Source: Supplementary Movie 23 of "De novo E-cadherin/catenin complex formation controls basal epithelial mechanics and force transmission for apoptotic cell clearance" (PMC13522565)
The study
The authors film living zebrafish embryos, blastula to gastrula stage, to test what E-cadherin and its partner proteins do when the outer surface epithelium takes up apoptotic cells. Apoptosis is induced in a scattered subset of embryonic cells by injecting mRNA for the pro-apoptotic protein Bax.

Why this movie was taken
It compares two live embryos. Left: injected with E-cadherin morpholino (E-cad MO), which lowers E-cadherin. Right: the same morpholino plus overexpression (OE) of the myosin phosphatase complex (Mypt1 with PP1βa and PP1βb), intended to lower Myosin II activity. Top row: the surface epithelium; bottom row: the interior of the same embryo. Cyan is Lifeact-GFP (F-actin); red is Lyn-tdTomato, a membrane marker co-injected with Bax that labels the apoptotic cells and their fragments. Confocal z-stacks; the methods give 60 to 120 s between time points for such movies. The printed clock reads 02:09:00 in the last frame (probably h:min:s). The scale bar length is not given in the available text.

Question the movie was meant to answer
Does overexpressing the myosin phosphatase complex in E-cadherin morpholino embryos change the uptake of apoptotic cells by the epithelium, compared with the morpholino alone?

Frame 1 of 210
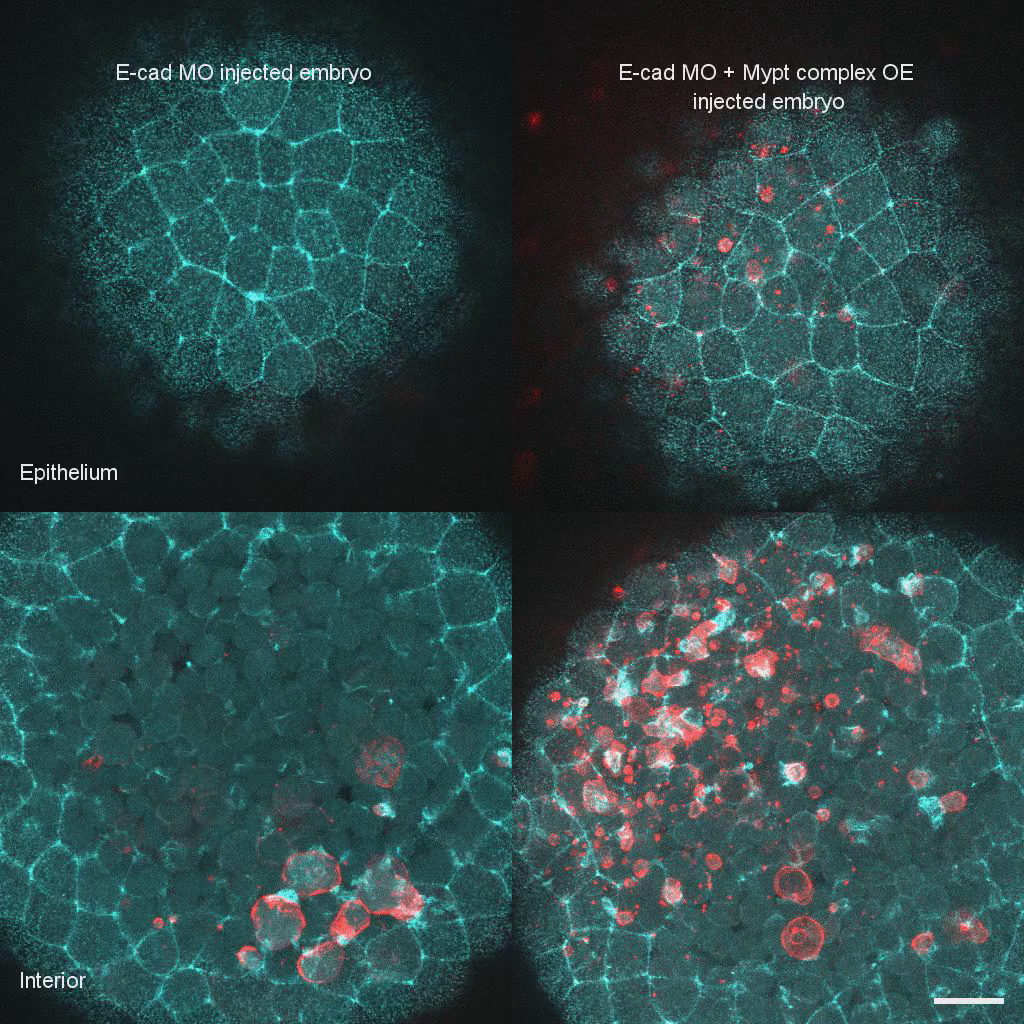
The zebrafish embryo at this stage is a mound of loose deep cells under a one-cell-thick surface epithelium, the enveloping layer. The embryo has no professional phagocytes yet, and earlier work shows that this epithelium clears dying cells itself, using actin-driven phagocytic cups. E-cadherin couples neighbouring cells to their contractile actomyosin. Myosin phosphatase dephosphorylates myosin light chain, so overexpressing it should relax that contractility. The experiment asks whether relaxation alters uptake when E-cadherin is low.

Despite the morpholino, both epithelia are continuous sheets, with Lifeact marking F-actin along polygonal borders and at vertices. Knockdown may be partial, or other adhesion may hold the sheet: in this layer EpCAM acts partly redundantly with E-cadherin (PMC2700972). The two embryos start in different states. In the morpholino-only embryo, the Bax-expressing clone is a small group of mostly large, rounded cells with Lyn-tdTomato around their edges, and the epithelial plane holds no clear fragment. In the phosphatase embryo, many cells have already broken into small bodies among F-actin-rich, misshapen cells, and its epithelial plane already shows roughly 35 to 50 bodies, densest over the debris. Many lie within cell outlines. Some have probably been engulfed already, though one plane cannot exclude bodies pressed beneath the sheet. Later uptake must therefore be judged against both the debris available and this starting load.

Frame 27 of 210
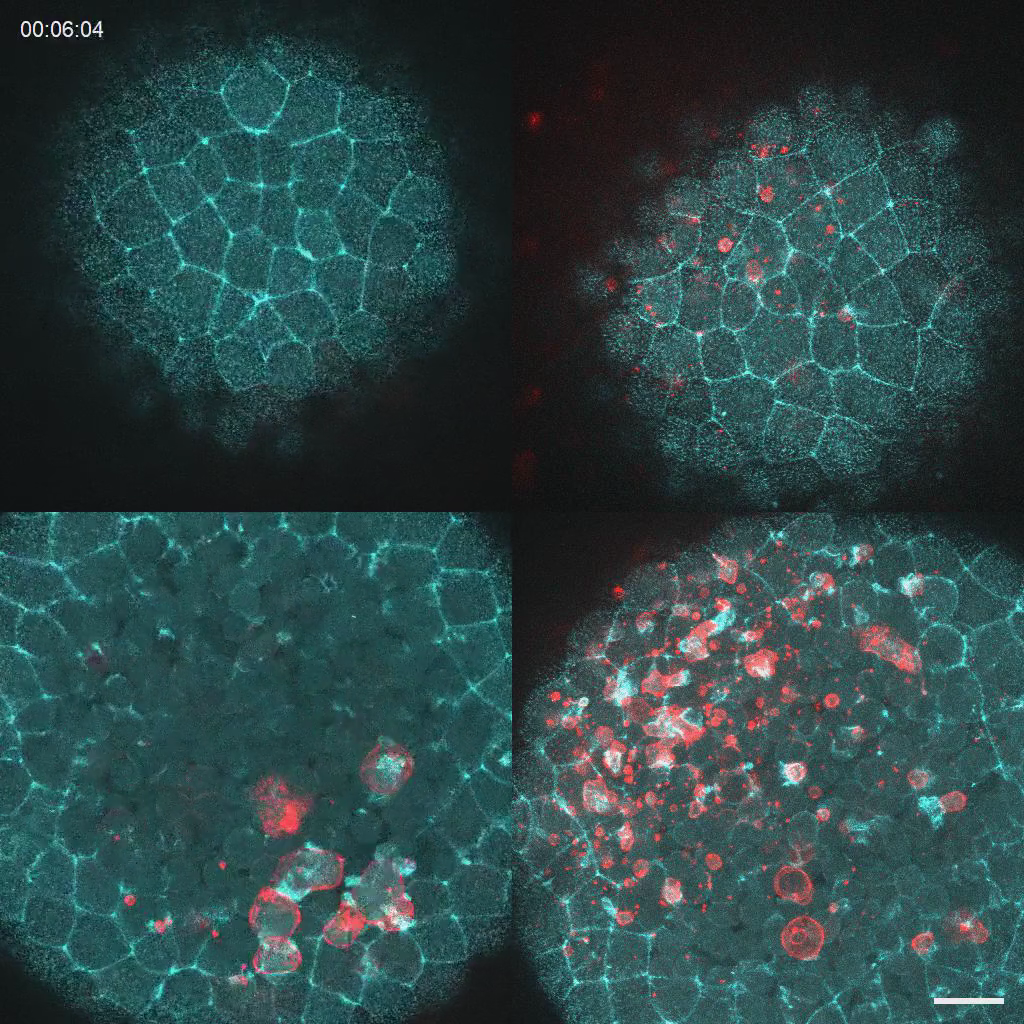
In the morpholino-only embryo, the Bax-expressing cells remodel their actin cortices within the first 6 minutes on the clock (the earlier frames were a title hold), while staying whole. One rounded cell now has dense Lifeact inside its Lyn-tdTomato rim, and the cluster near the surface layer has become more irregular, with F-actin-rich caps on its outer sides. In other cells, caspases cleave ROCK1, and the resulting actomyosin contraction drives blebbing and fragmentation (PMC11139034). These caps could be an early sign of that, or ordinary cortical activity in cells that are still viable, since no cell is seen to fall apart. Another strongly Lyn-positive cell, with ragged outlines, comes into view deeper in, probably by moving into the focal plane. The few small Lyn-tdTomato bodies between the cluster and the epithelium were already there at the start, so a little debris exists but is not visibly increasing. The epithelial plane still holds no engulfed fragment, and its junctional F-actin stays continuous.

The phosphatase embryo looks identical in every cell and fragment, which living tissue would not do, so its series is probably being held still and says nothing yet about uptake.

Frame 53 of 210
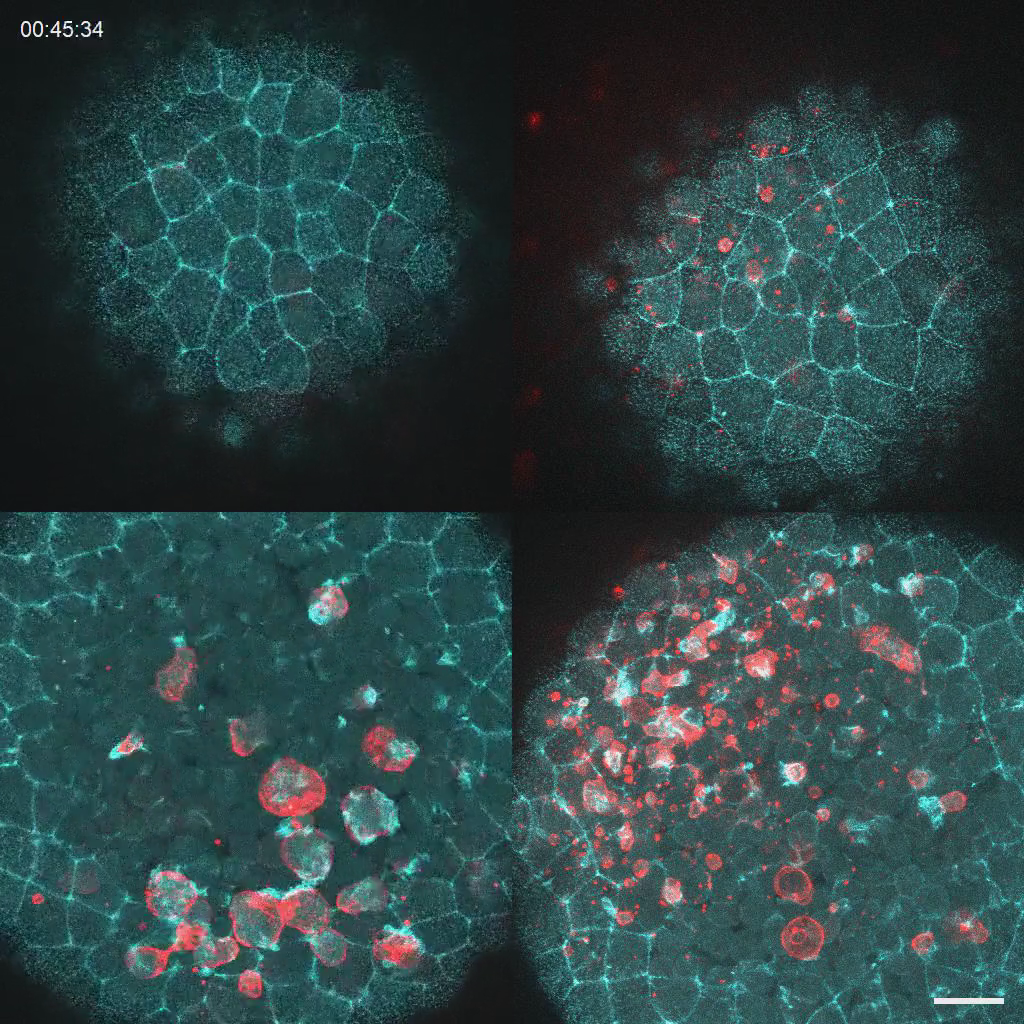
In the morpholino-only embryo, the Lyn-positive clone is growing in the interior but still supplies few fragments. Over about 40 minutes, the Lyn-tdTomato-positive cells in this plane rise from a handful to roughly twenty. Several first look faint and blurred and then sharpen, so deep cells are probably moving into focus as the blastoderm rearranges, rather than all newly starting to die.

Many carry patchy, Lifeact-rich cortices and caps that change shape, consistent with contraction and blebbing, yet most stay large and whole, including the cell with dense internal Lifeact. Only scattered small bodies lie near the epithelium.

The epithelial cells change shape while their junctional F-actin stays continuous. A few show faint, diffuse Lyn-tdTomato, but no discrete engulfed body is clear. Scarce targets could explain this as well as poor uptake could.

The phosphatase embryo remains frozen, so no comparison is possible yet.

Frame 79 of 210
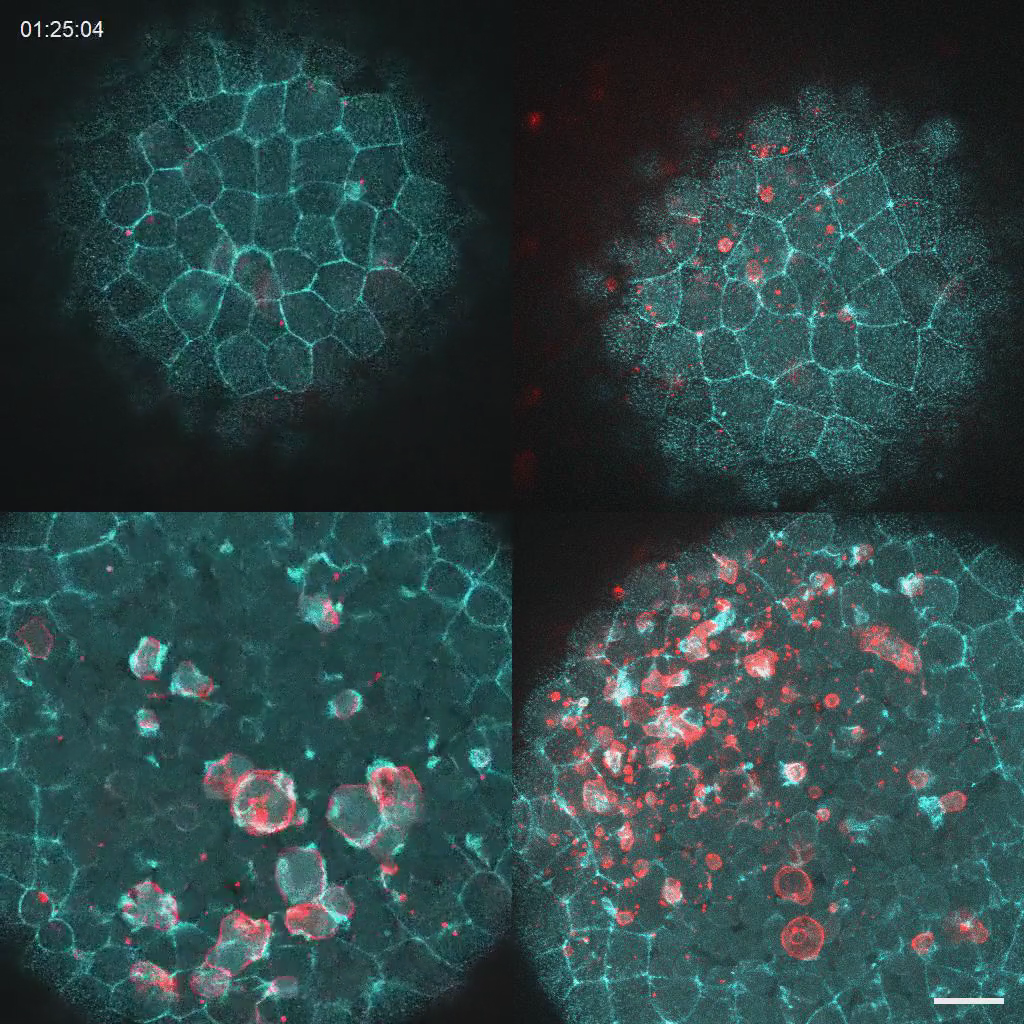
The clone in the morpholino-only embryo is now starting to shed small debris, and some of it reaches the epithelium. Near the margin of the deep-cell mass, a faint Lyn-tdTomato patch gave way within about 6 minutes to a cluster of small bodies, so one cell there probably fragmented. Deeper in, an elongated Lyn-positive cell split into two similar, Lifeact-rich pieces that then drifted apart. This could be apoptotic break-up or a late division. Most large cells remain whole, and their actin-rich cortices keep remodelling.

The epithelial plane, empty until about 0:45, now contains a few discrete Lyn-tdTomato bodies, four to eight by 1:24, mostly at or near cell borders. One lies beside a compact Lifeact patch, which could be a phagocytic cup or simply a local actin accumulation. Near the centre, junctional Lifeact thickens from about 1:00 into an arc that still wraps one side of a single cell, while diffuse Lyn-tdTomato lies under that cell and its neighbours. The sheet may be reacting to a large clone cell pressed against it, since no discrete cargo forms there. Uptake therefore looks sparse rather than excluded, and targets remain few.

The phosphatase embryo is still frozen, so the comparison must wait.

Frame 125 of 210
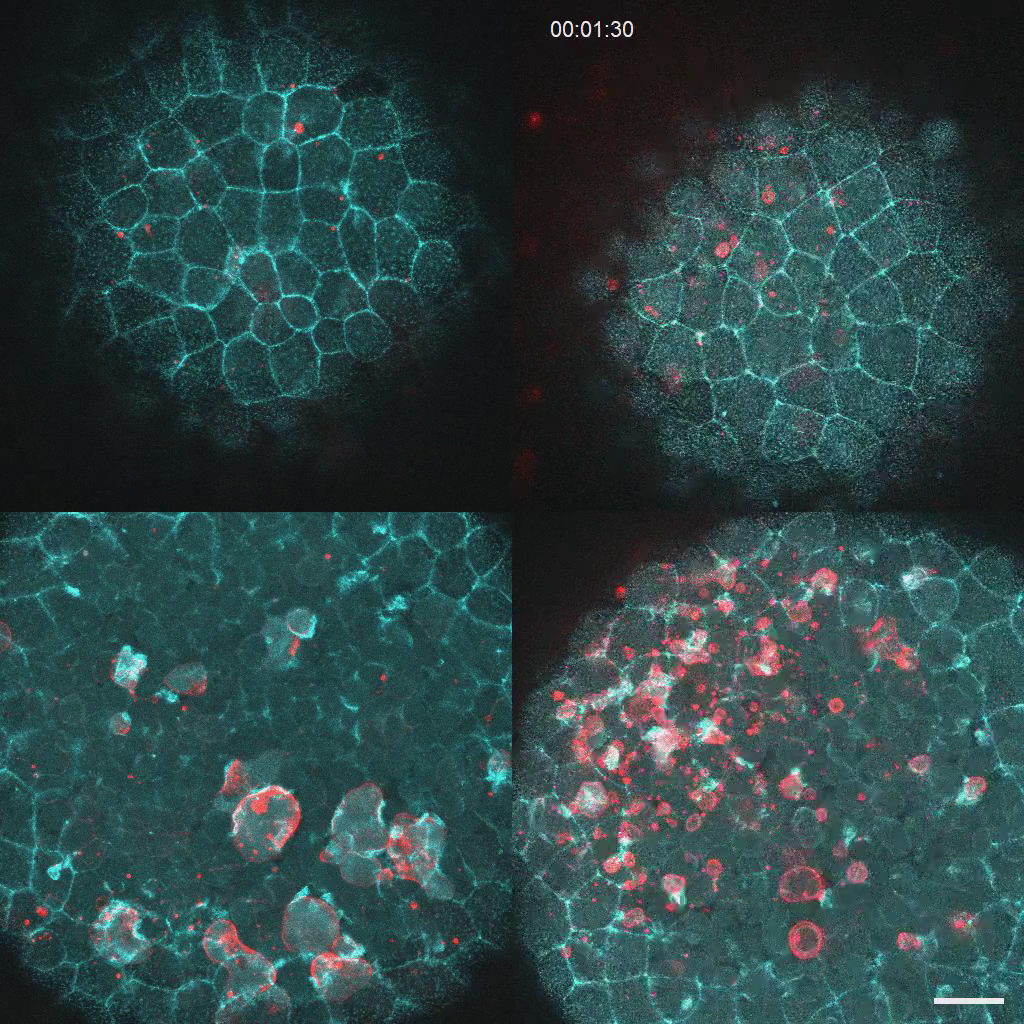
The morpholino-only epithelium now gives one good candidate for uptake, so low E-cadherin has not abolished it. A small Lyn-tdTomato body lies within one cell's outline, and at 1:38:45 a compact, very bright Lifeact accumulation appears against it, just inside the border. It stays until 1:43:15, is gone by 1:44:45, and leaves a larger Lyn-positive body that rounds up by 1:47 and persists at 2:00. A transient actin coat followed by retained cargo fits a phagocytic cup closing and disassembling, although an actin-rich fragment rising from beneath could look similar. Elsewhere the sheet gains only small specks, reaching about 8 to 15 bodies by 2:00. The thick Lifeact arc round the central cell persists, with diffuse Lyn-tdTomato under it that condenses but does not become a clean rounded cargo. The clone sheds more specks while most large cells stay whole. Uptake ends sparse, but debris was scarce too.

The phosphatase embryo now begins to play, confirming that it had been held still while the first ran. In its first 90 seconds, a long Lyn-positive cell changes outline among small bodies, and neighbouring clone cells reshape and move. Many epithelial fragments were present from the start, so they do not yet show faster uptake.

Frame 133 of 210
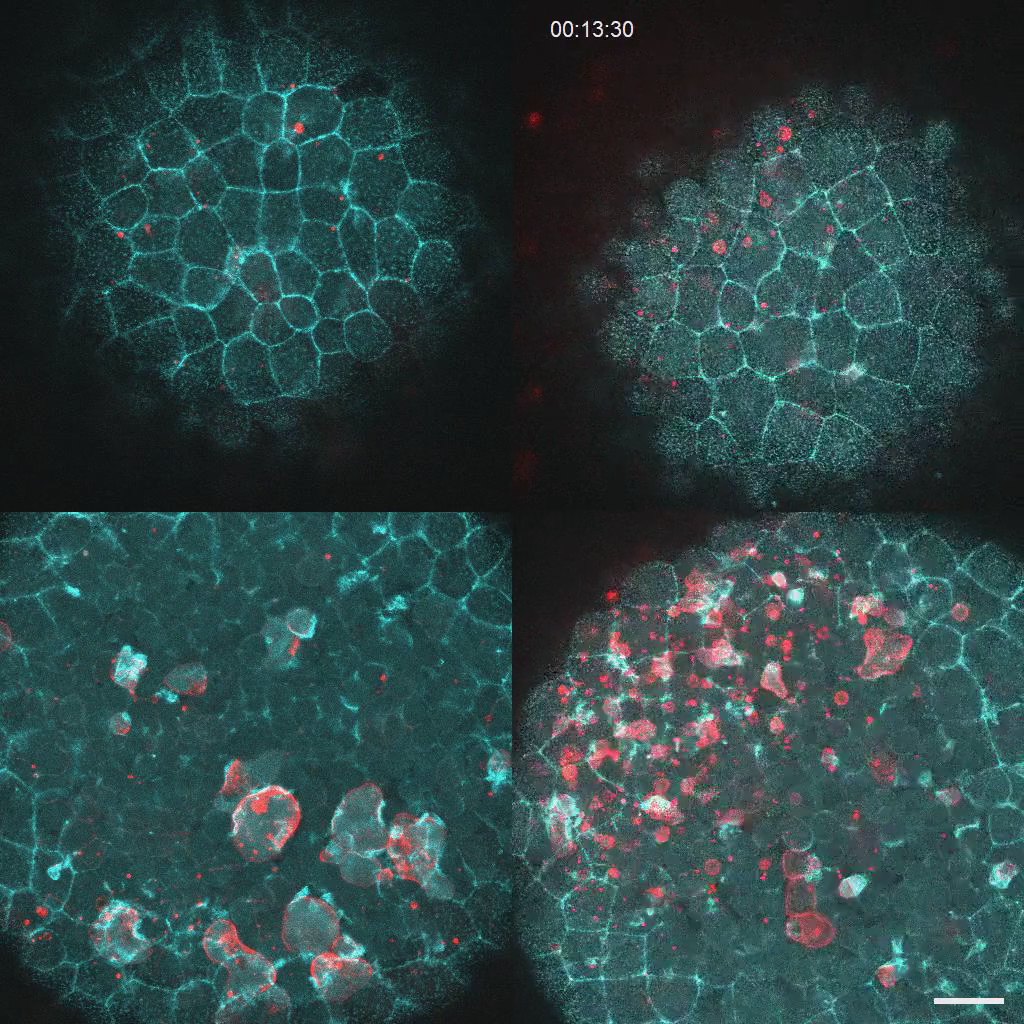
In the phosphatase embryo, clone cells still reshape vigorously within minutes, so overexpression has not abolished cortical actin dynamics. Their Lifeact-rich caps form and fade. One compact Lyn-tdTomato body is nearly encircled by Lifeact by about 7:30 to 9:00, which could be its own contracting cortex or a neighbour's phagocytic cup. Two large, round Lyn-positive cells come into contact and deform, and the upper one becomes faint and subdivided, by break-up, division or leaving focus. The long cell gathers into one broad, intact body.

The epithelium stays continuous and its fragments turn over in view without a clear net gain. A larger body appears near the margin by about 7:30 and persists, while the irregular cluster becomes a smaller compact body. Lifeact brightens along a junction beside one Lyn-tdTomato body from about 9:00 to 13:30, without surrounding it; another vertex flares at 4:30 and again at 13:30 with no compact cargo enclosed. Actin flares therefore occur both with and without cargo. Some cargo is probably inside cells, but no complete engulfment is resolved. The morpholino-only embryo is now held on its last frame.

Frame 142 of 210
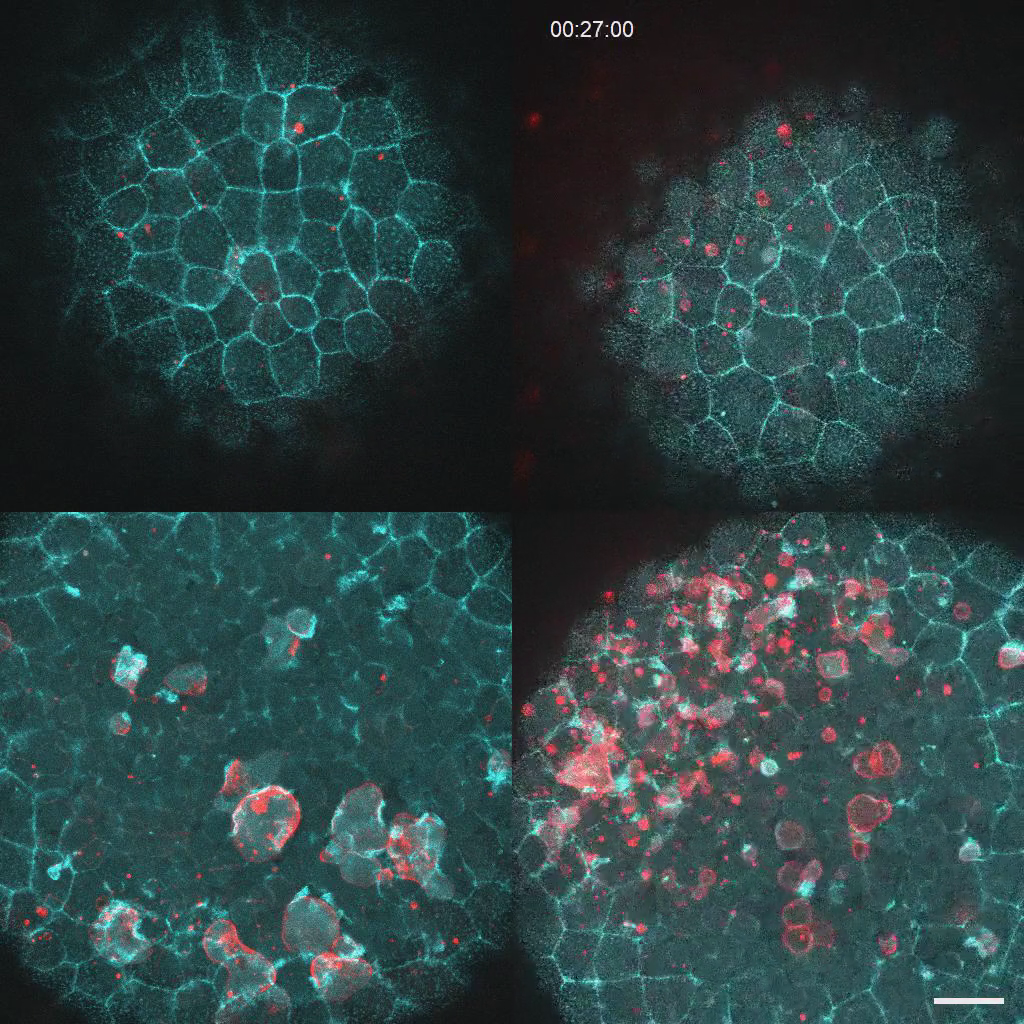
In the phosphatase embryo, some Bax-clone cells seem still able to divide while others break up. One large Lyn-tdTomato cell comes into view, is round by 19:30, and within 3 minutes becomes two lobes pressed together. Lifeact marks their interface at 25:30, and the lobes then look unequal. A neighbour also becomes two overlapping profiles. Rounding followed by a midline split fits cytokinesis, though apoptotic splitting or overlapping cells could look similar. If this is division, enough Myosin II activity remains to close a cleavage furrow, so contractility is probably lowered rather than abolished.

The broad cell I called intact is no longer so: between 19:30 and 22:30 it gives way to smaller, Lifeact-rich pieces. On the debris-dense side, a Lyn-rich mass enlarges, possibly clumped dying cells.

The epithelium stays continuous and keeps several bodies within cell outlines, some now ring-like. Their persistence fits retained cargo, but their number does not clearly rise, and the brief junctional Lifeact patch near 22:30 leaves no resolvable uptake.

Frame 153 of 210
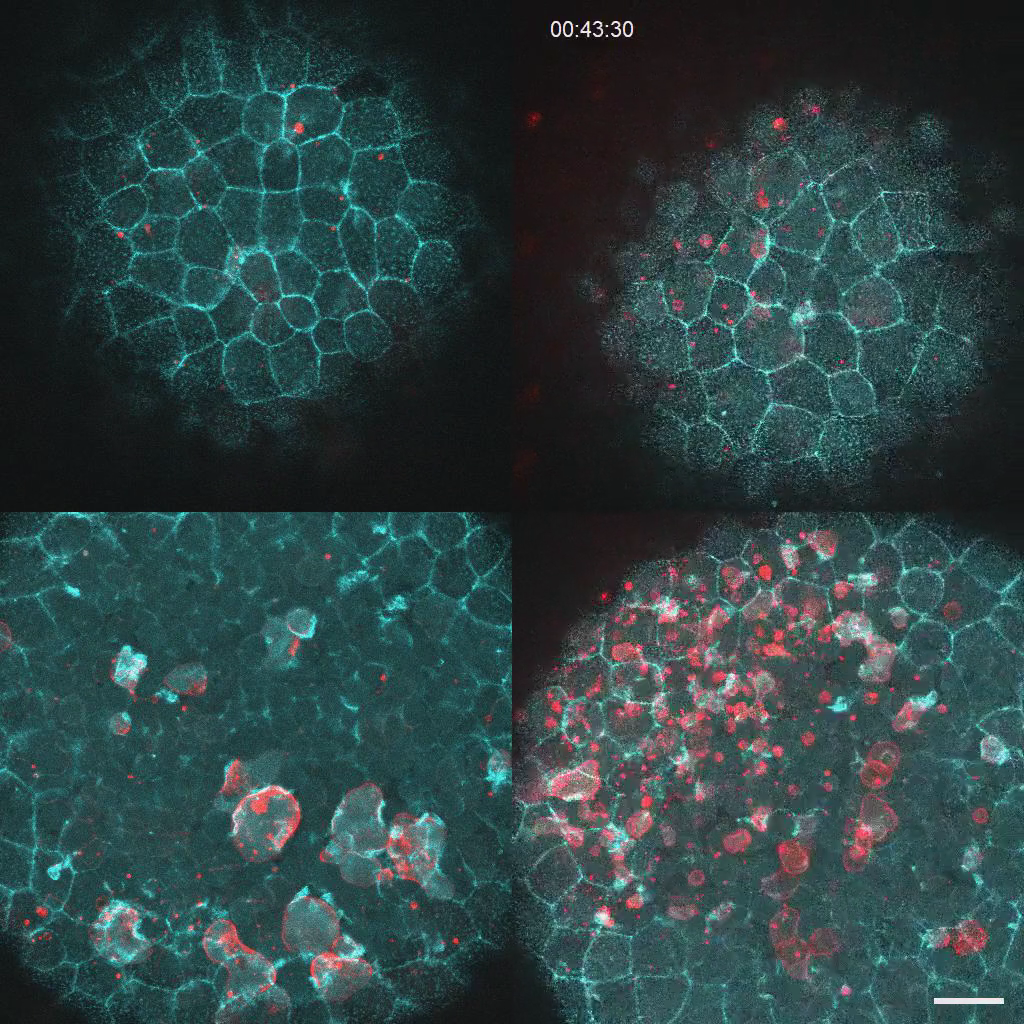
On the debris-dense side of the phosphatase embryo, clone cells keep breaking down. Lifeact-rich clumps give way to many small Lyn-tdTomato bodies. The large Lyn-rich mass behaves differently: between about 0:36 and 0:42 it resolves into about three adjoining profiles with Lifeact along their shared borders, so it is a group of still-intact cells rather than clumped remains. By 43:30 its area in this plane is falling steeply as the inner members leave view and one stays. More small bodies now lie inside polygonal Lifeact outlines, probably epithelial cells where the domed sheet curves through this plane. That fits ongoing uptake, but the epithelium coming into focus over debris would look similar.

In the epithelial plane, several cells on the same side hold small bodies, and one larger body becomes irregular. From about 37:30, Lifeact brightens at junctions near the centre, leaving a compact patch at 43:30. This could be a cup or local contraction, and no cargo is clearly enclosed.

Among the large clone cells, one pair stays pressed together, fitting division without proving it. A neighbour turns two-lobed by 34:30, then irregular, which favours apoptotic break-up there.

